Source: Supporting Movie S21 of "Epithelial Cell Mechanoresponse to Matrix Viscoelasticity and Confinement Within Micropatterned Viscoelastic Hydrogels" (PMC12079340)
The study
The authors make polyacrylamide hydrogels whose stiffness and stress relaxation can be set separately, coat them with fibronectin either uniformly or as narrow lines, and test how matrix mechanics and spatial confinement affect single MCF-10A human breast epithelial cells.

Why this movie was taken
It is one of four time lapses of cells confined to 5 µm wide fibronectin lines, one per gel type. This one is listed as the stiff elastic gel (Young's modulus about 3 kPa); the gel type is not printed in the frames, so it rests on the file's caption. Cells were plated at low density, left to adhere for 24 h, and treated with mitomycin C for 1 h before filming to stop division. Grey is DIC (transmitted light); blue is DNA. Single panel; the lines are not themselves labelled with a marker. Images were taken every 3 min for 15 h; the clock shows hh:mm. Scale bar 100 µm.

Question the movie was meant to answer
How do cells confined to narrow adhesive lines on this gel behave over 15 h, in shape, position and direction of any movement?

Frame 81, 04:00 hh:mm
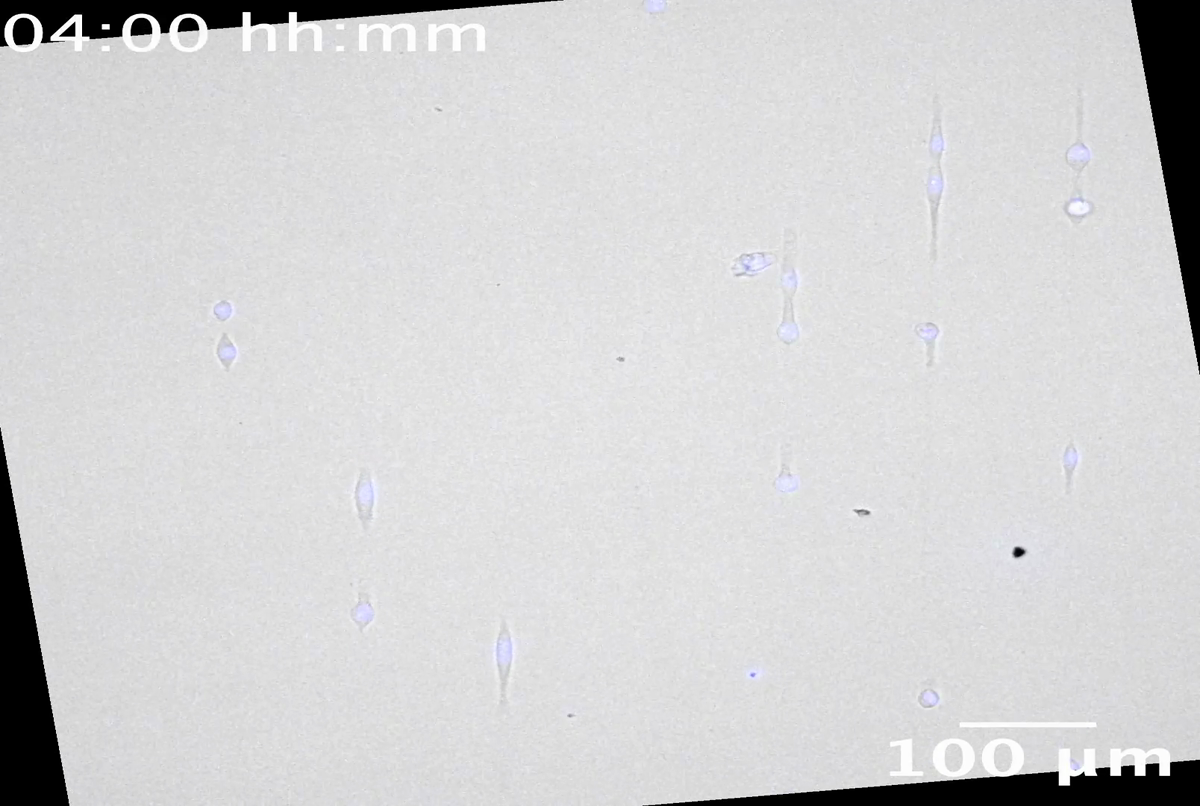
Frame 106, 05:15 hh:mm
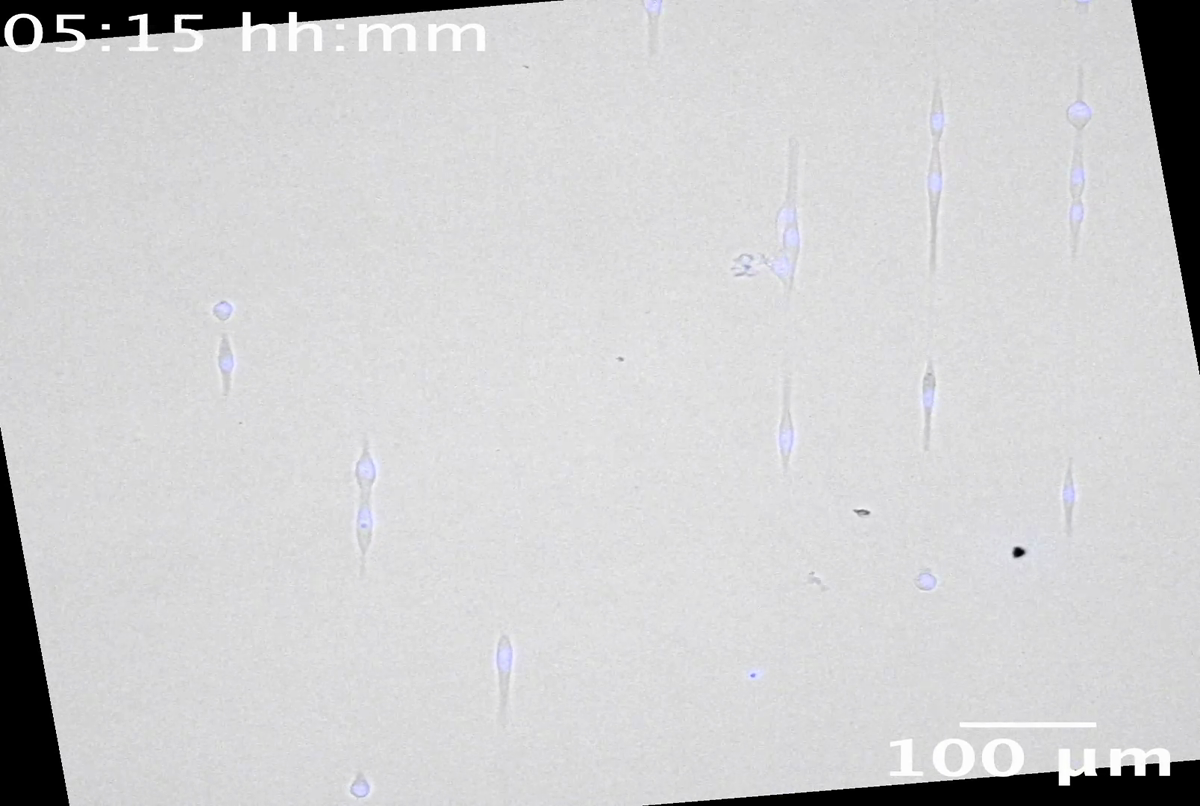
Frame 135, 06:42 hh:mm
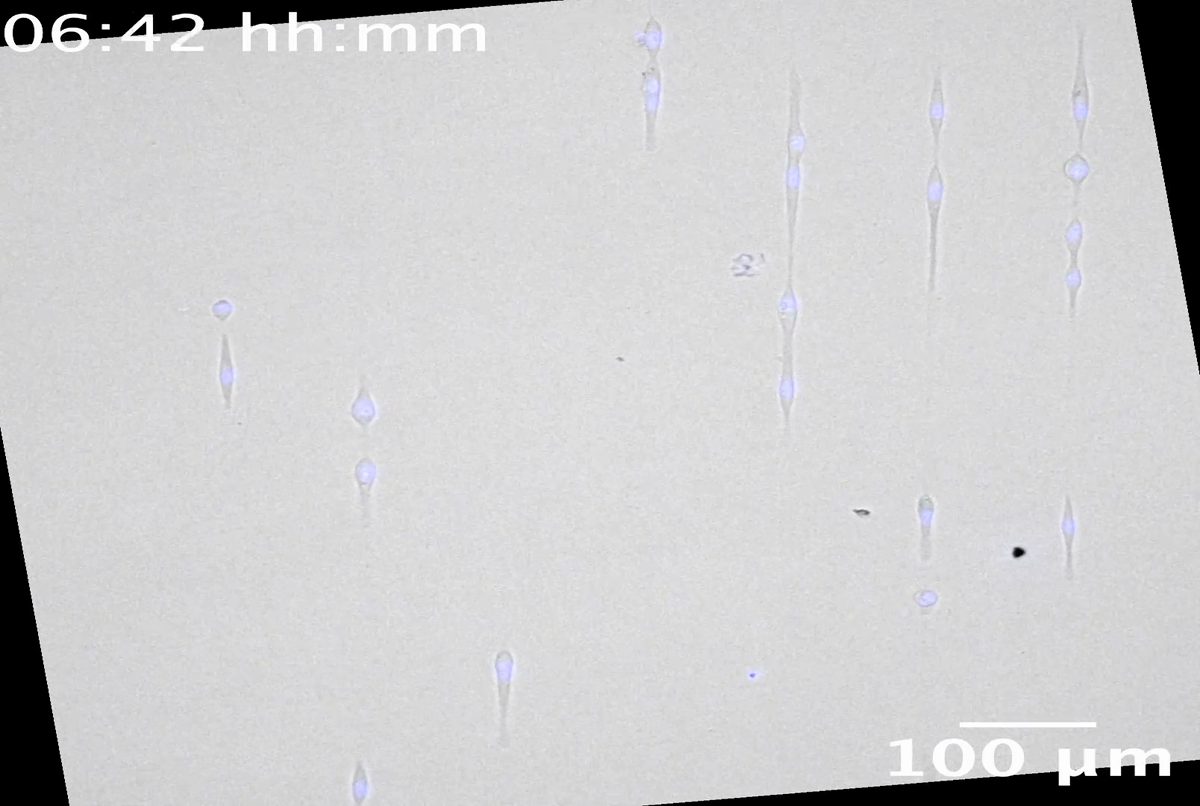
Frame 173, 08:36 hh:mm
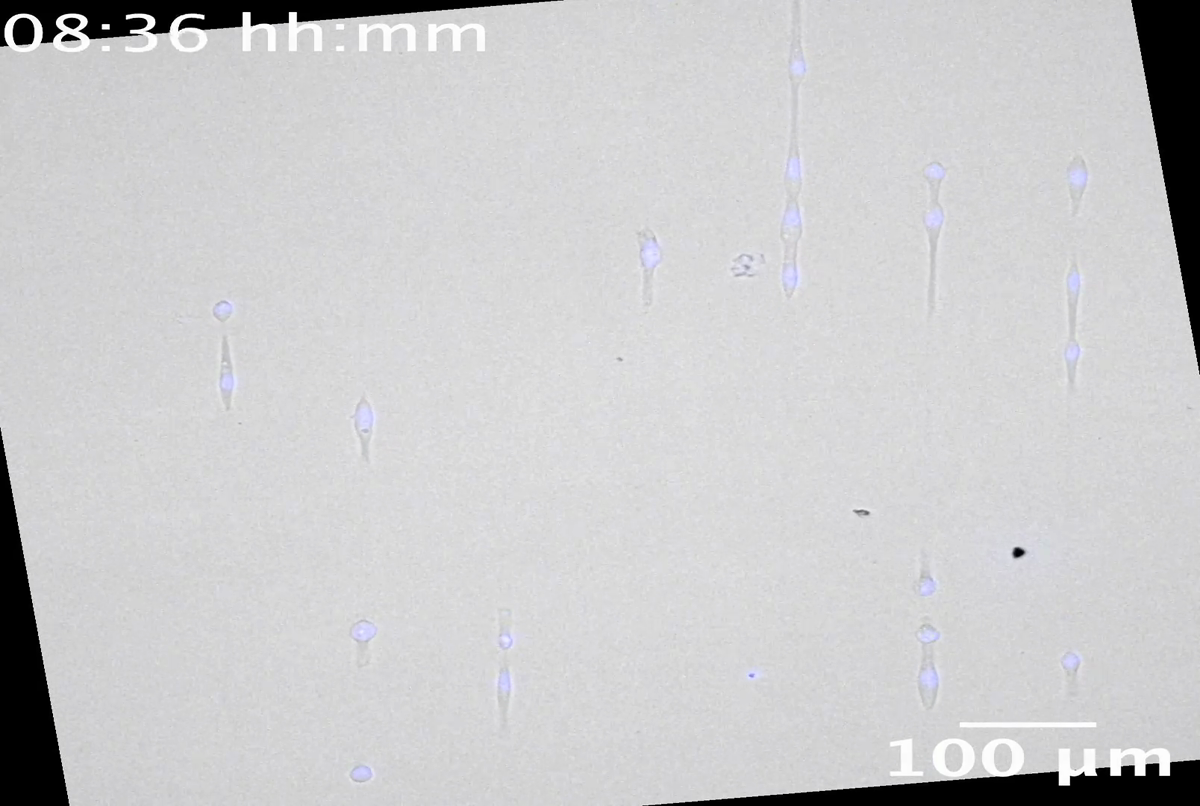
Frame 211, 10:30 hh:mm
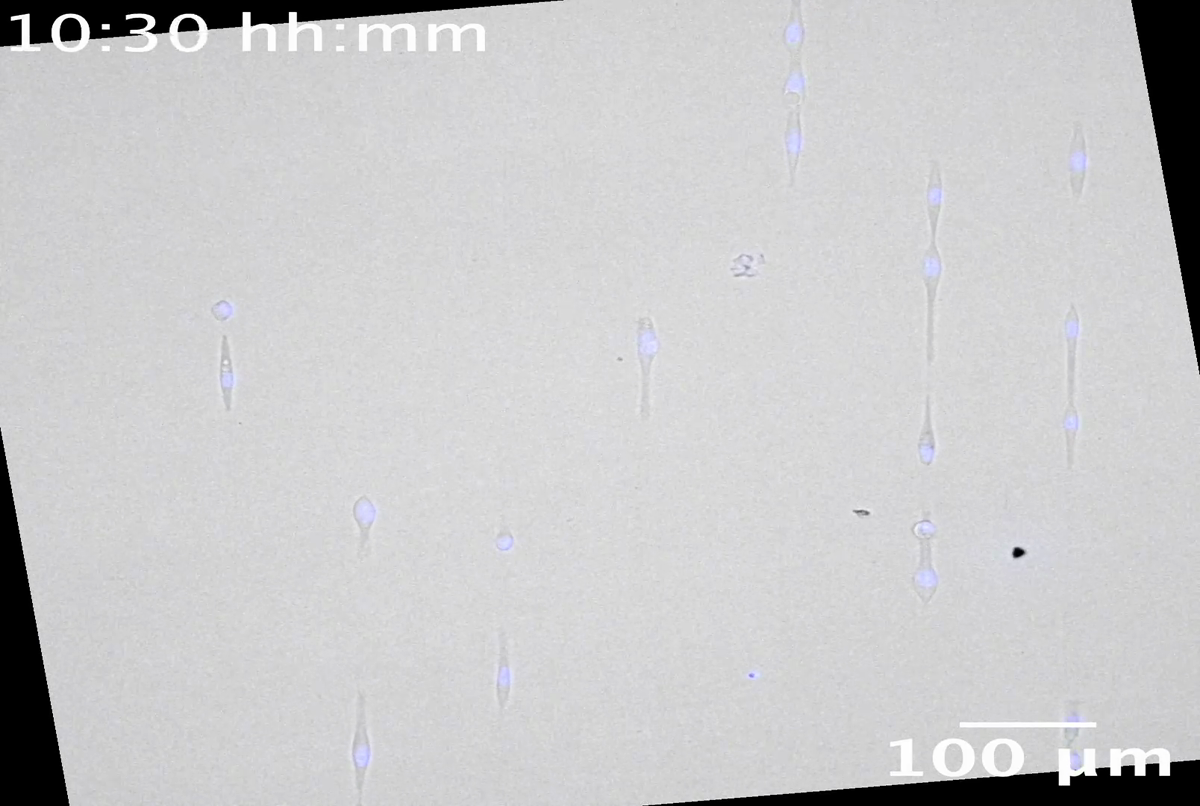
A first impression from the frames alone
A direction reversal passes through a middle cell to one the newcomer never visibly touches. Seen: at 07:15 the first cell drives the round cell ahead of it while a newcomer approaches from the other side. By 07:42 the newcomer is next to the round cell. By 08:06 the round cell has turned back while the first cell is still at the end of its advance. By 08:33 the first cell has reversed too, and all three then travel as a train in the newcomer's direction. The notes recorded that both cells backed up but not the order. Inference: polarity reversal may pass from cell to cell with a lag of roughly 20-30 min, through contact repulsion, junctional pulling or pushing. Known: contact can reset Rac/Rho polarity in other cells. A serial relay is a possible elementary step in how a one-dimensional train picks its direction.

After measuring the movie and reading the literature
Two successive head-on bumps turn a cell line
In one event on a narrow adhesive track, a newcomer met a middle cell, which turned back, and 27 minutes later a third cell that the newcomer never visibly touched turned back after bumping into the middle cell; this is best read as two ordinary collisions in a row.

This rests on one event of three MCF-10A cells on one line. The first reader's order is correct. The middle round cell turns at frame 155 (07:42), the first cell at frame 164 (08:09), 27 min later, and all three then travel in the newcomer's direction. The newcomer and first cell never visibly touch. Drift and repeated frames are excluded.

First, what speaks against a strong reading. Nothing here can test cause: there is no perturbation, reporter or force map. My automatic contact test failed, so contact times are by eye. Of five multicell turns examined in this movie, only this one runs near cell then far cell; in four the far cell turned first or together with the near one, one of them weak because both cells were almost still. The other three line movies have no comparable event. And the round cell's earlier nuclear turn, at frame 118, came about 4-6 frames before visible contact.

Two details also alter the description. The first cell was not driving the round cell by contact; bare substrate lay between them. And the round cell retreated only about 12 µm, stalled between its neighbours over frames 160-167, and moved on after the first cell had begun to leave.

Timing still points to pairwise contact. In this event 2 of 2 reversals followed that cell's own visible contact: about 9 min for the round cell, about 21 min for the first. The first cell held 62 µm/h after the newcomer met the round cell and after the round cell turned; it slowed from frame 158, just after its own front arrived, and grew a new front on the free side. It then left faster than the newcomer advanced, so pushing does not explain it. A signal passed during their seven frames of contact is possible but not needed.

Across the movie, 20 of 33 turning points had a neighbour ahead within 45 µm, against 23% of moving cell-frames; 13 had none within that distance and 5 none visible ahead. The association is real but turning is not only contact-linked.

The source paper aims at single cells, names cell-cell contacts as a limitation, and shows no collisions in Figure 4 or the passages read. I read the legend of Figure S12 but did not see its plot. Pairwise reversal with this sequence and time scale is known in neural crest cells on lines (PMC3773336). What remains is one timed three-cell example.

Conclusion: order seen; contact as cause, and its mechanism, inferred.

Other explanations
1) Internal relay: B passes a reversal signal to A through a junction. For: B turned 27 min before A, and A and B were in contact for about 7 frames before A turned, so a signal during that contact cannot be excluded. Against: no visible contact when B turned, A's speed unchanged until contact, B stalled before A left, and 0 of 4 other multicell turns had this order. About 0.06.
2) Pushing by C. For: B is held between C and A, so pushing may contribute to B. Against, for A: it left at up to 84 µm/h while C moved at about 25-33 µm/h, and the A-B gap opened from 21 to 37 µm over frames 164-174. No force measurement. About 0.04.
3) Coincident spontaneous turns, or turns triggered at a distance. For: 13 of 33 turns had no neighbour ahead within 45 µm, B's frame 118 turn came before visible contact, and lone cells in S22 also turn. Against: both turns here follow closely on contact. About 0.10.
4) Drift, repeated frames or swapped tracks: excluded.

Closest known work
Nearest opened: PMC3773336 (Scarpa et al. 2013), head-on collisions of Xenopus neural crest cells on fibronectin lines: slowing on contact, protrusion collapse, new protrusion opposite, most cells apart by 30 min. Same: sequence and time scale. Different: cell type, 22 µm lines, two cells. Left as new: one timed three-cell example in MCF-10A cells on a 5 µm line, with the order of turns.
PMC5161303 (opened): model of collisions and of many cells on stripes, with repolarisation on contact and cell trains. Same: pairwise rules extended to rows. Different: simulation; no timed three-cell event in the passages read. It cites work on stripes that included MCF-10A.
PMC10695941 (opened): 1D lattice model of many cells with contact inhibition; no observed relay.
PMC3785843 (Desai et al. 2013, epithelial trains): tried, not available, so it may already show such events.

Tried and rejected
Automatic gap detection between A's front and B: reported almost no empty rows even where stills show a gap, so it was not used.
Same order elsewhere in the main movie, 0 of 4: line x=791 upper group, far cell at frame 20, contacting cell only at about 51 (cells heaped); same line, lower group, both at frame 13; line x=1074, farther cell 110, contacted cell 115 (both nearly stationary, so weak); same line, far cell 271, middle cell 281.
Claim that B's earlier turn at frame 118 followed contact: withdrawn; visible contact came at about frames 122-124.
Literature searches for a relay of repolarisation along a row of cells returned nothing relevant; the search covers titles and abstracts only.
The 33-turn count is approximate: turns near field edges and merged nuclei are imperfectly tracked.

